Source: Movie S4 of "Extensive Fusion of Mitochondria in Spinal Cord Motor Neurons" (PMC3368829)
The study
The authors label subpopulations of mitochondria in living motor neurons from embryonic day 14 rat spinal cord and follow the labelled organelles by fluorescence imaging over minutes to about a day.

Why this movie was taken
It is the first of three recordings of one length of neurite, made just after marking. Cells express mitoKaede, a matrix-targeted protein, from a lentivirus; it fluoresces green until violet-blue light (405 nm) converts it to red. A spot about 30 µm wide was illuminated for one minute. Left panel, red channel (converted protein); middle, green channel (unconverted protein); right, merge. Axon and dendrite could not be told apart in living cells. No drug is mentioned for this recording. The text gives one image every 10 s for 30 min, but the printed clock runs from 00:00:00 to 01:59:23, so the true interval is uncertain. Scale bar 10 µm.

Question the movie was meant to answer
How do converted and unconverted mitochondria in this stretch of neurite behave, in position, shape and colour, during the recording?

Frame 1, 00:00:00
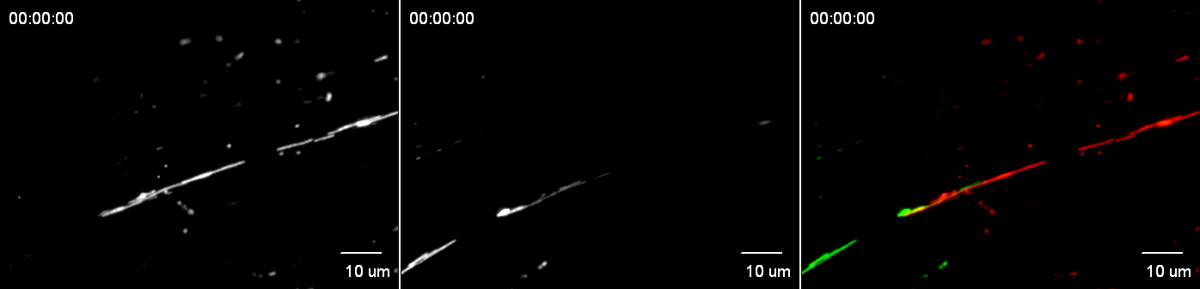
In a motor neuron's neurite, mitochondria are carried along microtubules by kinesin and dynein, or held in place by anchoring proteins, while fusion and fission remodel them. They supply ATP and buffer calcium far from the soma. Because mitoKaede sits in the matrix, its conversion marks one local cohort: movement would carry the mark away intact, whereas fusion would mix converted and unconverted protein within one organelle. The recording can therefore separate transport from content exchange.

At the start, the neurite holds long, slender mitochondria aligned with its axis, some lying end to end or overlapping side by side, as expected in a narrow process with bundled microtubules. Converted protein dominates about 75 µm of neurite, more than the nominal 30 µm spot, probably through stray light or spread within long organelles. Farther along, past a gap without labelled mitochondria, a group carries only unconverted protein, so it escaped the light.

At the edge of the converted stretch, a bright body rich in unconverted protein adjoins converted mitochondria, with both forms overlapping. That could be a partly illuminated mitochondrion, a recent fusion, or two organelles stacked below resolution; one frame cannot decide. Scattered short mitochondria nearby, mostly converted, probably belong to thinner crossing neurites. Motility cannot yet be judged.

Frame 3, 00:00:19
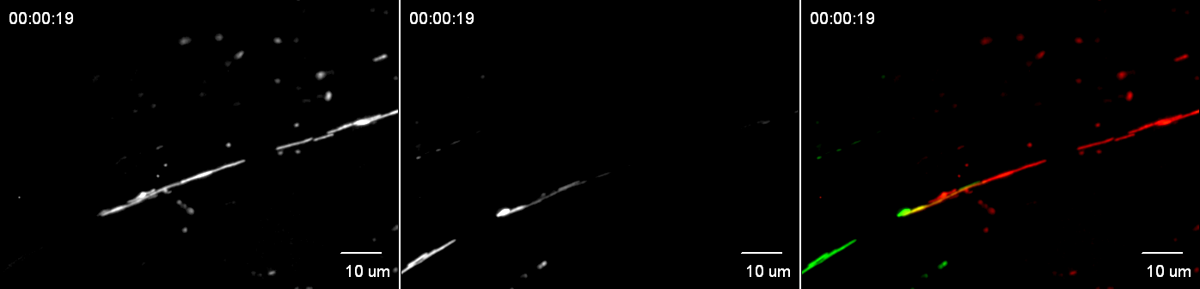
At least one mitochondrion is probably being carried along the neurite while the rest stay anchored. In the converted group farthest from the unconverted one, a faint patch of unconverted protein separates from the brightest body at 10 s and is about 4 µm farther along by 19 s, at the edge of view. A brightening of the converted signal advances with it, so this organelle probably carries both forms, perhaps through incomplete conversion. By the printed clock it travels at roughly 0.4 µm/s, within the range known for motor-driven mitochondrial transport, though three images make the track tentative. Its direction relative to the soma, and so the likely motor, is unknown.

The long mitochondria hold their ends and shape, as expected if docked. At the conversion boundary, the two forms overlap slightly more evenly from 10 s onward, but a small shift of stacked organelles could produce this, so it does not demonstrate fusion. The wholly unconverted group remains separate.

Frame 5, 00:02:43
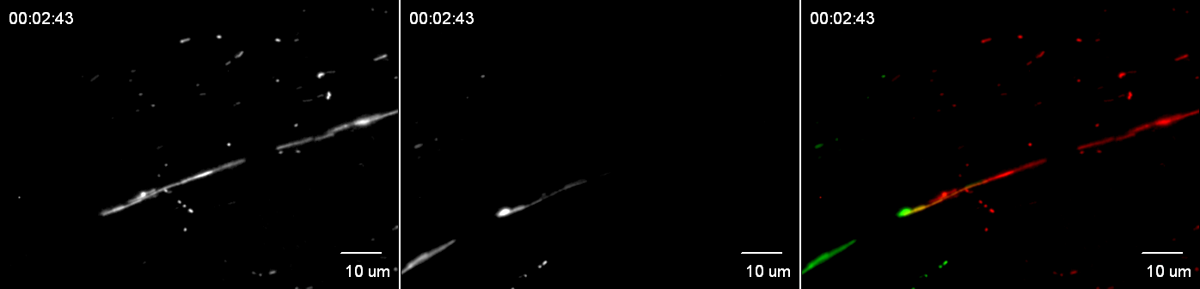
Mitochondria in this neurite are mostly parked: over about two and a half minutes the long ones keep their ends, overlaps and the gaps between them, as expected for organelles anchored to the cytoskeleton. Their apparent widening and dimming is not swelling or loss of protein, because focus shifted between 19 s and 2:03, sharpening the small mitochondria of neighbouring neurites as the long ones blurred. Those small organelles therefore lie at another depth, which supports their belonging to separate, probably thinner neurites.

At the conversion boundary, the bright body remains rich in unconverted protein while its neighbours stay mainly converted. In other cells, matrix proteins spread through a continuous matrix within seconds, so this persistent difference suggests separate compartments and gives no sign of new fusion here.

The faint unconverted patch tracked earlier is no longer detectable. It may have been carried out of view or lost to defocus, and the long gap between images leaves that transport event unconfirmed.

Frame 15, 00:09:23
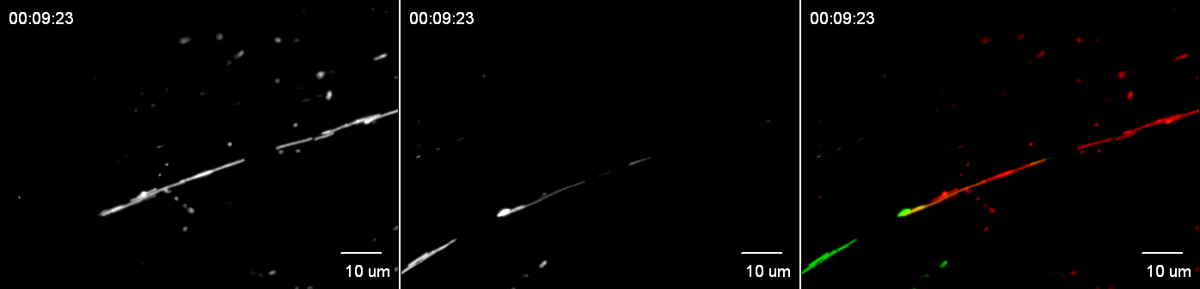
A slender mitochondrion that is mostly unconverted travels through the converted stretch, away from the boundary body. Its front lies near the middle of this stretch at 3:07 and advances about 17 µm to the edge of the gap by 9:23. It goes in three runs, about 6 µm by 4:43, 4 µm between 5:23 and 6:03 and 5 µm after 8:03, with near standstills between, and shows itself as a separate segment about 5–6 µm long. Microtubule motors often move mitochondria in such runs and pauses, perhaps as opposing motors or tethers engage.

The segment leaves no new signal behind it: the short, faint unconverted piece that it passes was already there in the first image and has not moved. Transport therefore explains the advance better than protein spreading through a fused matrix. The segment still looks largely unconverted after passing converted neighbours, so close contact alone has not visibly mixed their contents. Brief, limited exchange could still go unnoticed.

The long mitochondria and the boundary body hold their places. In the far converted group, a thick patch slides about 4–5 µm toward the gap by 8:43, so some organelles stacked there are mobile too. The general narrowing reflects returning focus, not constriction or fission.

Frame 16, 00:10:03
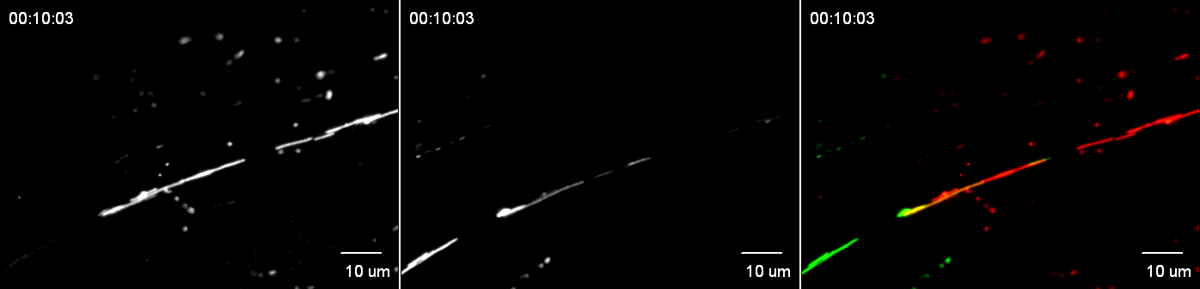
Mitochondria in the main neurite stay docked over these 40 seconds, and the slender, mostly unconverted segment has paused at the edge of the gap. Both forms of mitoKaede brighten together in nearly every organelle, including those of neighbouring neurites. That points to a change in imaging rather than new protein or matrix mixing, so the stronger overlap at the boundary is no evidence of fusion. The boundary body keeps its largely unconverted end.

The brighter signal shows residual unconverted protein in the far converted group, supporting incomplete conversion there. It also makes clearer the short unconverted piece behind the paused segment. That piece has kept its place since the first image, so it is probably a docked mitochondrion and not a fragment shed by the traveller.

Away from this neurite, an unconverted rod about 2.5 µm long appears as two bodies about 2 µm apart. It had already looked two-lobed in some sharper images, so two touching mitochondria, or one with a thin waist, fit at least as well as a new fission.

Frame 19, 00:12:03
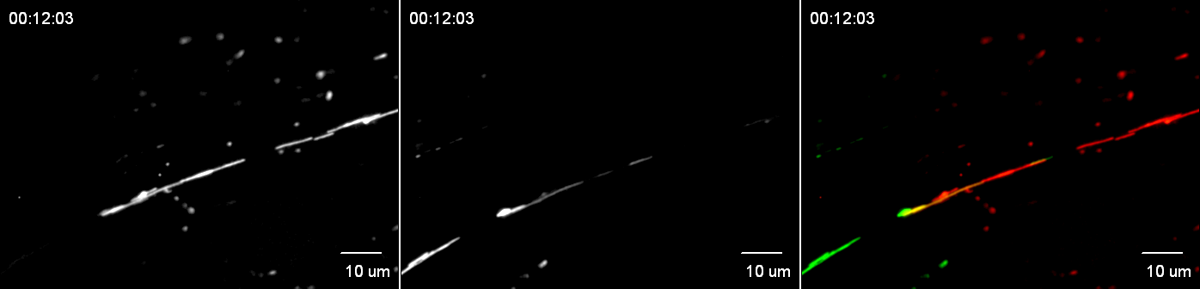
A mitochondrion in the far converted group slides along the neurite while its neighbours stay docked. Its thick trailing end moves about 4 µm toward the bright body between 10:03 and 11:19, roughly 0.05 µm/s, then stops. That slow average probably includes unresolved pauses, or drag from tethers or crowding. A thinner, converted mitochondrion is exposed where it lay, so the two were probably stacked and slid apart; retraction of one long organelle would look similar. The edge of the faint unconverted signal shifts by about the same distance, suggesting that the moving organelle carries both forms of mitoKaede because conversion was incomplete.

The slender, mostly unconverted segment and the short piece behind it stay paused, and the boundary body keeps its unequal mixture, so there is still no sign of content exchange.

Away from this neurite, the two unconverted bodies have closed up into one rod again, which weakens the case for lasting fission. They may be touching and shifting, or have stayed joined by a thin bridge; re-fusion is possible but unproven.

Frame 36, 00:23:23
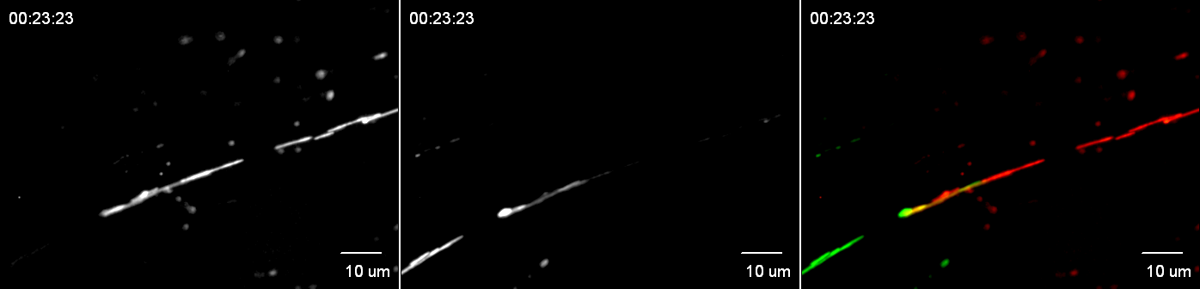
The slender, mostly unconverted mitochondrion reverses and travels back toward the boundary body. Between 12:03 and 14:03 it shortens from about 6 to 4 µm, becoming a brighter piece at the edge of the gap, then stretches out again; compaction or folding fits better than loss of protein. It then retreats about 10 µm between 16:03 and 19:23 (roughly 0.05 µm/s), slows, and by 23:23 lies near where it first emerged. Such reversals suggest that kinesin and dynein compete on the same organelle, or that tethers redirect it, but neither is visible here.

Its unconverted signal now meets the tail of the boundary body. Overlap or end-to-end contact explains this as well as fusion would, and the boundary body keeps its unequal mixture.

Other mitochondria pass in opposite directions. A small converted one crosses the gap from the central stretch to the far group between 20:03 and 21:07. In the far group, a patch carrying both forms slides about 8–9 µm toward the gap from 21:07 to 23:23, crossing from one docked segment onto the next. A thick portion there also slides roughly 3 µm toward the gap after 14:03 while thinner mitochondria keep their places, which favours stacked organelles sliding past one another over the retraction I considered earlier.

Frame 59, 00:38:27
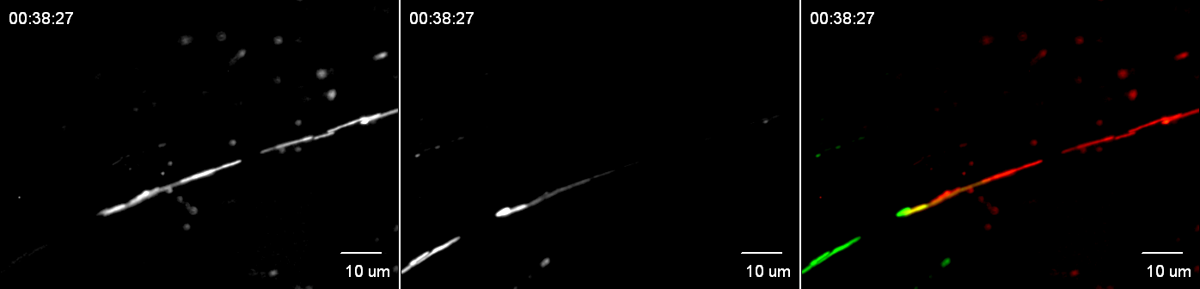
The slender, mostly unconverted mitochondrion finishes its return and now lies against the boundary body. It barely moves until 28:43, advances about 6 µm by 33:23, pauses, then covers roughly another 5 µm by 38:27. These runs and pauses again fit intermittent motor pulling, with tethers or crowding probably slowing it. As its signal leaves the converted stretch, the body's tail brightens in unconverted protein, with a sharp outer end, so the organelle has probably slid alongside or over the tail. Fusion would also add signal there, but the body keeps its largely unconverted tip and the converted neighbours gain no obvious unconverted protein.

In the far converted group, the patch carrying both forms runs on to the edge of the gap, and from 24:39 a thin end about 3 µm long protrudes there. At 29:07 it stands free as a short mitochondrion and by 30:43 it has drawn back to touch the near segment, so it is probably a separate organelle sliding out from docked ones. A second patch carrying both forms leaves the next segment after 36:03 and travels about 8 µm toward the gap by 38:27.

Away from this neurite, the unconverted rod again resolves into two bodies at 33:23 and then one, further weakening the case for lasting fission.

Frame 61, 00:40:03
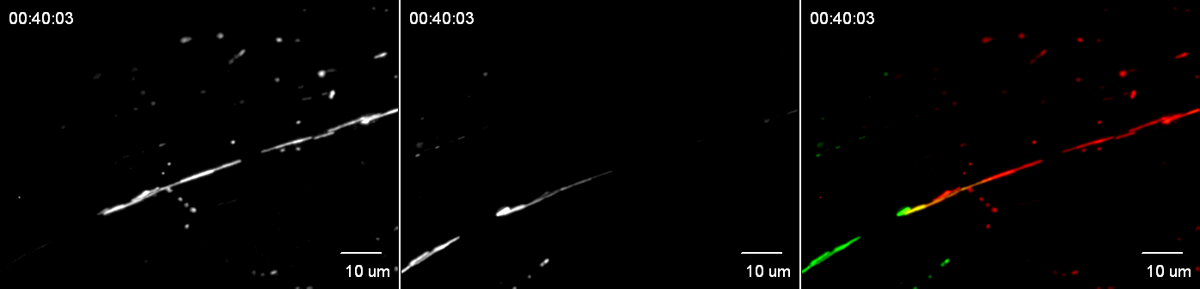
The slender, mostly unconverted mitochondrion is probably sliding on along the boundary body. Unconverted signal has built up in the part of the tail next to the bright end, shifts into that end by 39:23, and leaves the adjoining tail dimmer by 40:03. A carried organelle fits this better than spreading protein, but overlap hides its outline and a focus shift at 40:03 dims everything somewhat. The faint docked piece beyond the tail fades with that shift and need not have moved.

In the far converted group, the patch carrying both forms advances about 3 µm farther along the near segment, and another mitochondrion carrying both forms appears at the edge of view.

The focus shift explains why the small mitochondria of neighbouring neurites turn from round blurs into compact dots and rods; they have not shrunk or divided. It also shows the boundary more clearly: the largely unconverted tip lies partly beside a rod carrying both forms, suggesting separate, stacked organelles. The thin tail carries both forms even where it stands clear of thicker converted neighbours, so it is either one mixed matrix or two very slender mitochondria side by side.

The isolated unconverted rod again resolves into two bodies as focus sharpens, so its earlier switching probably reflected focus more than fission or movement.

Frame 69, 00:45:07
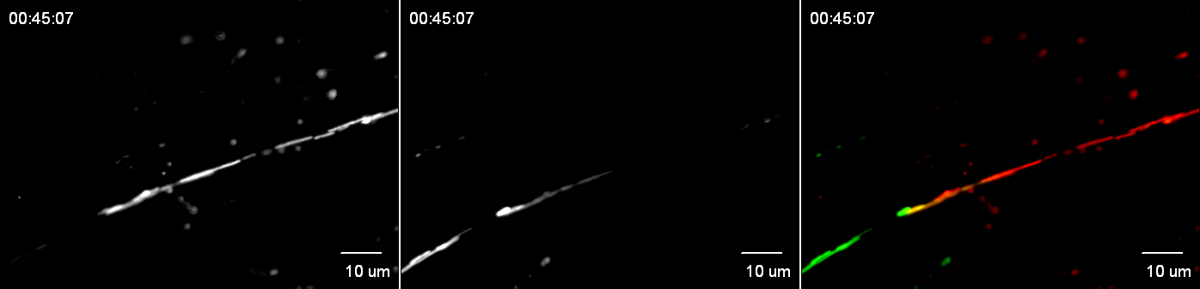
The slender, mostly unconverted mitochondrion leaves the boundary body and crosses to the unconverted group. It emerges beyond the body's tip at 41:23, stands alone in the intervening gap at 43:23 as a segment about 5 µm long, and overlaps the group's near end from 44:03. Its length and steady course match the organelle that slid along the body, so it is probably the same one, though the body hid it briefly. It carries no visible converted protein, so passing the mixed body caused no obvious exchange.

In the far converted group, two short mitochondria enter the other gap, heading the same way. One slides along the near segment as a bright patch and emerges as a separate piece between 42:43 and 44:43, having moved roughly 8 µm since 40:03. The longer organelle keeps both ends, so the patch was probably stacked on it. Ahead, the thin mitochondrion at the gap's edge separates as a piece about 3 µm long by 42:03, comes close to the central stretch by 44:43, then draws back slightly. Fission may have freed it, but sliding out of overlap would look the same.

A mitochondrion carrying both forms enters from the edge of view, passes the far bright body and stops about 10 µm farther in by 42:43. The shared direction suggests one prevailing motor bias at this time. The boundary body's unequal mixture persists.

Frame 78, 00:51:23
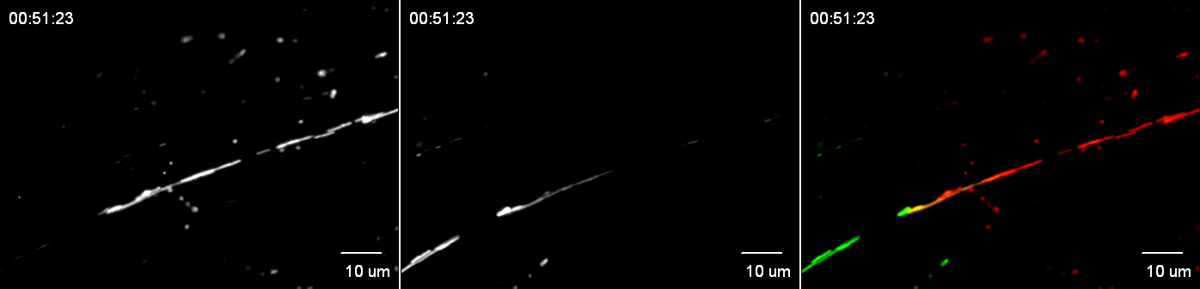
The mitochondrion carrying both forms of mitoKaede that had paused beside the far bright body sets off toward the boundary body, sliding along a docked converted neighbour. Between 49:07 and 51:23 its bright patch, visible in both channels, covers roughly 11 µm at about 0.08 µm/s, within the slower range of motor-driven transport. Its departure thins the overlap it left and exposes a narrow gap, so it was probably a separate organelle stacked there. It stays compact and leaves no obvious unconverted protein in the neighbour, which argues against extensive matrix mixing but not brief exchange.

The two short converted mitochondria had reversed earlier. By 46:43 the leading one has drawn back about 2–3 µm, then mostly stays put, while the one behind it has probably rejoined the far group, whose near end brightens. Contact or overlap explains this without fusion.

The slender mitochondrion that crossed from the boundary body slides back out of the unconverted group by a few µm at 46:43, then merges with the group by 48:03. Overlap suffices to explain this, and because both are unconverted, the marker could not reveal a fusion. The boundary body keeps its unequal mixture.

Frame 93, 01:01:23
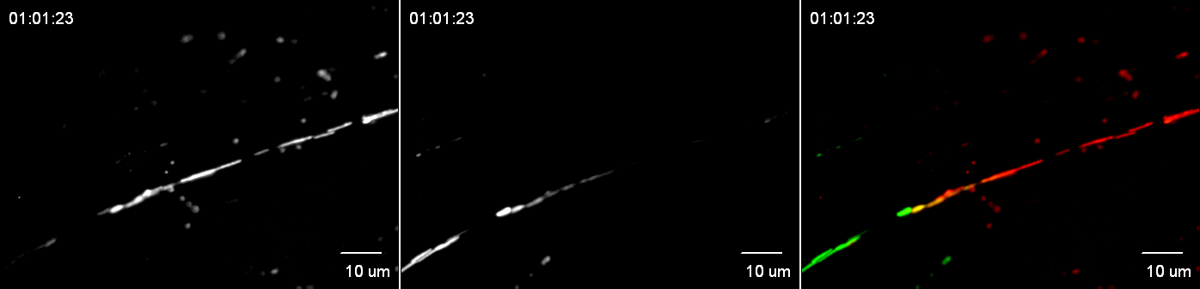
The mitochondrion carrying both forms runs on through the central converted stretch to the boundary body's tail, passing docked organelles. It crosses the gap by 53:23 and reaches the tail by 56:43, covering about 37 µm at 0.12 µm/s, and its unconverted signal stays with it. A small converted mitochondrion then appears beyond the body's tip at 59:23, where an unbroken run would have placed it, stalls briefly, and reaches the unconverted group by 1:01:23.

These may be one organelle, but the emerging one carries no detectable unconverted protein, the tip loses converted signal as it leaves, and the tail keeps a new patch of both forms where the traveller passed. The traveller may instead have docked while a stacked converted neighbour departed. Brief fusion followed by fission, known in other cells (PMC3359327), could also transfer content. The movie cannot separate these.

At 1:01:23 a thin unconverted end begins to slide out of the group toward the body, past the arriving converted organelle. In the far group, the thin extension of the bright body withdraws about 2 µm by 58:03, through sliding or retraction. In a neighbouring neurite, a converted piece appears beside a round mitochondrion by 1:00:03 as a body about 3–4 µm away shrinks; fission then transport, or separation of touching organelles, could explain this.

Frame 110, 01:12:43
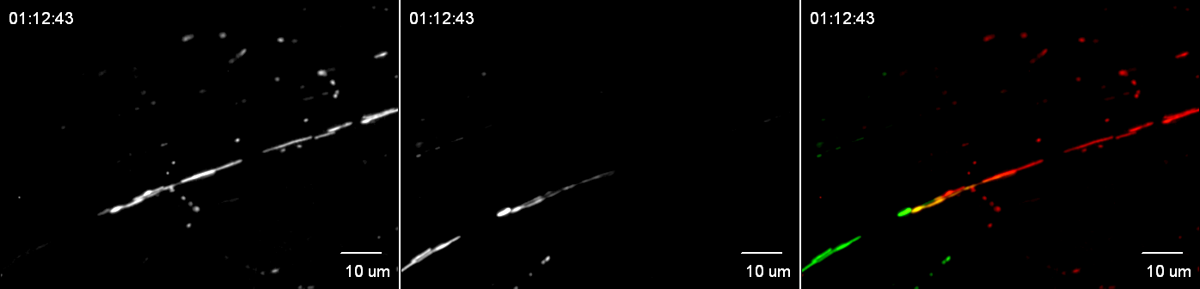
An unconverted mitochondrion crosses from the unconverted group to the boundary body, while the small converted one travels the other way past the group. The unconverted segment slides out of the group's near end after 1:01:23, has crossed most of the intervening gap by 1:02:43, waits against the body's tip until about 1:05:23 and enters the overlap by 1:06:43. A patch of unconverted signal then builds in the near part of the tail by 1:07:47 and shifts outward by about 2–3 µm by 1:12:43. It is as slender as the mitochondrion that had crossed to the group earlier, so it is probably that one returning, although the group hid it meanwhile.

The small converted mitochondrion covers roughly 10 µm by 1:03:23 (about 0.08 µm/s), nearly stops until 1:05:23 and has left the view by 1:06:43. The group keeps no lasting converted signal, so close passage did not produce obvious mixing.

In the far converted group, a bright patch leaves the near segment, bridges to the next one at 1:06:43 and lies about 8–9 µm away by 1:08:43, then drifts back about 3 µm by 1:12:43. The near segment keeps its length, so a separate mitochondrion probably slid over docked ones and reversed. The short piece formerly in the gap has merged visually with this group.

The boundary body's tip keeps its unequal mixture.

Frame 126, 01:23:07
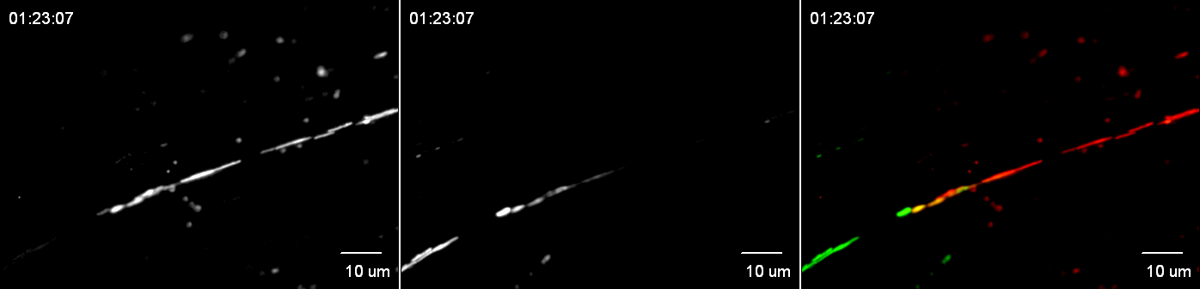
The boundary body's tail includes a mitochondrion that can slide away, so it is more than one fixed organelle with a mixed matrix. A patch rich in unconverted protein leaves the part of the tail nearest the body and moves into the converted stretch. It covers about 3–4 µm by 1:14:43 and roughly 7–8 µm by about 1:18:03, then largely holds its place. The tail thins where it left and brightens where it arrived, as expected for a carried organelle; protein spreading through one fused matrix should have evened the signal out instead. This is probably the slender mitochondrion that came in from the unconverted group, still moving outward, although overlap at the body interrupts the track.

In the far converted group, the shuttling patch completes its return to the near segment by 1:19:23, and a thin end of that segment stands apart in the gap from about 1:19:23 until it touches again at 1:22:43. Sliding explains both without fission.

The body's tip and the next piece stay docked and keep their unequal mixture, and the unconverted group does not move. The blurring by 1:23:07, clearest in neighbouring neurites, reflects focus rather than swelling.

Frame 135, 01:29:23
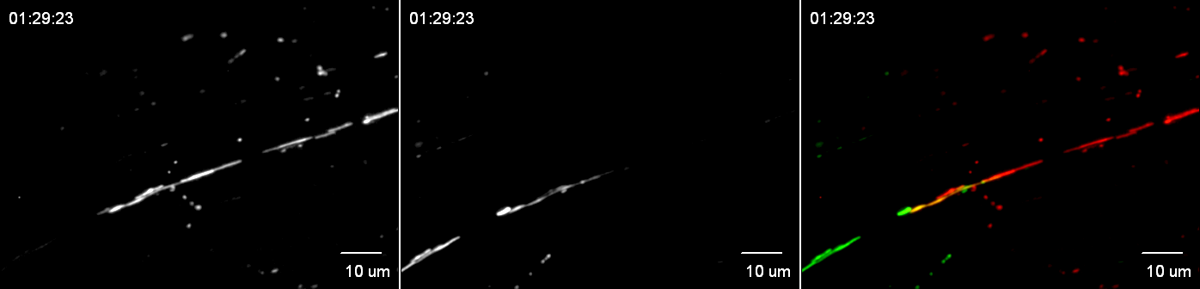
Three small, unconverted mitochondria, each about 1 µm across, leave the unconverted group and file along the boundary body into the converted stretch. The leading one enters the intervening gap by 1:26:03; all three lie along the body and its tail at 1:27:07, roughly 6–8 µm apart, and the first has covered about 40 µm by 1:29:23, near 0.2 µm/s. Such compact organelles outpace the slender ones here, as lighter, freer cargo might. They keep their outlines beside the mixed body, so passage caused no obvious fusion.

A faint converted mitochondrion crosses the other gap from the central stretch to the far group between 1:25:23 and 1:26:43. In the far group, a converted mitochondrion repeats its out-and-back trip between docked neighbours. Its bright patch leaves the near segment, reaches the overlap within the next one by 1:26:43, roughly 6–7 µm away, and has drawn back about 5–6 µm by 1:29:23. A separate organelle sliding over anchored ones fits better than fusion. Opposing motors or elastic tethers could produce such reversals, but neither is visible.

The thin extension of the far bright body disappears by 1:24:03, probably by sliding in or retracting. The unconverted patch in the boundary body's tail stays distinct from its converted neighbours. Returning focus, rather than fission, probably explains why small mitochondria in neighbouring neurites again resolve into separate bodies.

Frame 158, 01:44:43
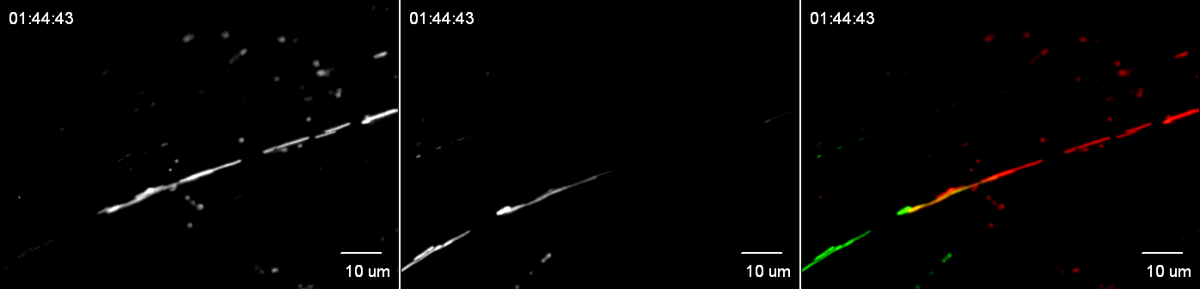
The three small, unconverted mitochondria continue in single file through the converted stretch, away from the boundary body. From 1:32:03 to 1:34:43 they move about 12–20 µm each, and the first two leave the view by about 1:37. The last pauses for two minutes in the gap beside the converted pieces there, until 1:36:03, then runs steadily past the far group and covers about 32 µm from 1:36:43 to 1:39:07, roughly 0.2 µm/s. Their shared direction suggests that one motor type dominates in this convoy. They look mixed only while overlapping converted mitochondria, and leave no lasting unconverted signal there, so passage caused no obvious fusion.

The unconverted patch in the boundary body's tail shifts about 2 µm back toward the body at 1:38:43, filling a dimmer stretch so that the tail looks smoother. Signal gained nearer the body and lost at the outer end fits a sliding organelle; sudden local fusion is possible but not needed. The unequal tip persists.

A docked mitochondrion in the far group condenses into two bright, rounded bodies at 1:43:23 and is a slender rod again by 1:44:03, a reversible contraction or beading and not fission. A short converted piece parts from the near segment by 1:34:43 and rejoins it visually by 1:42:03. The unconverted group extends about 2–3 µm toward the body.

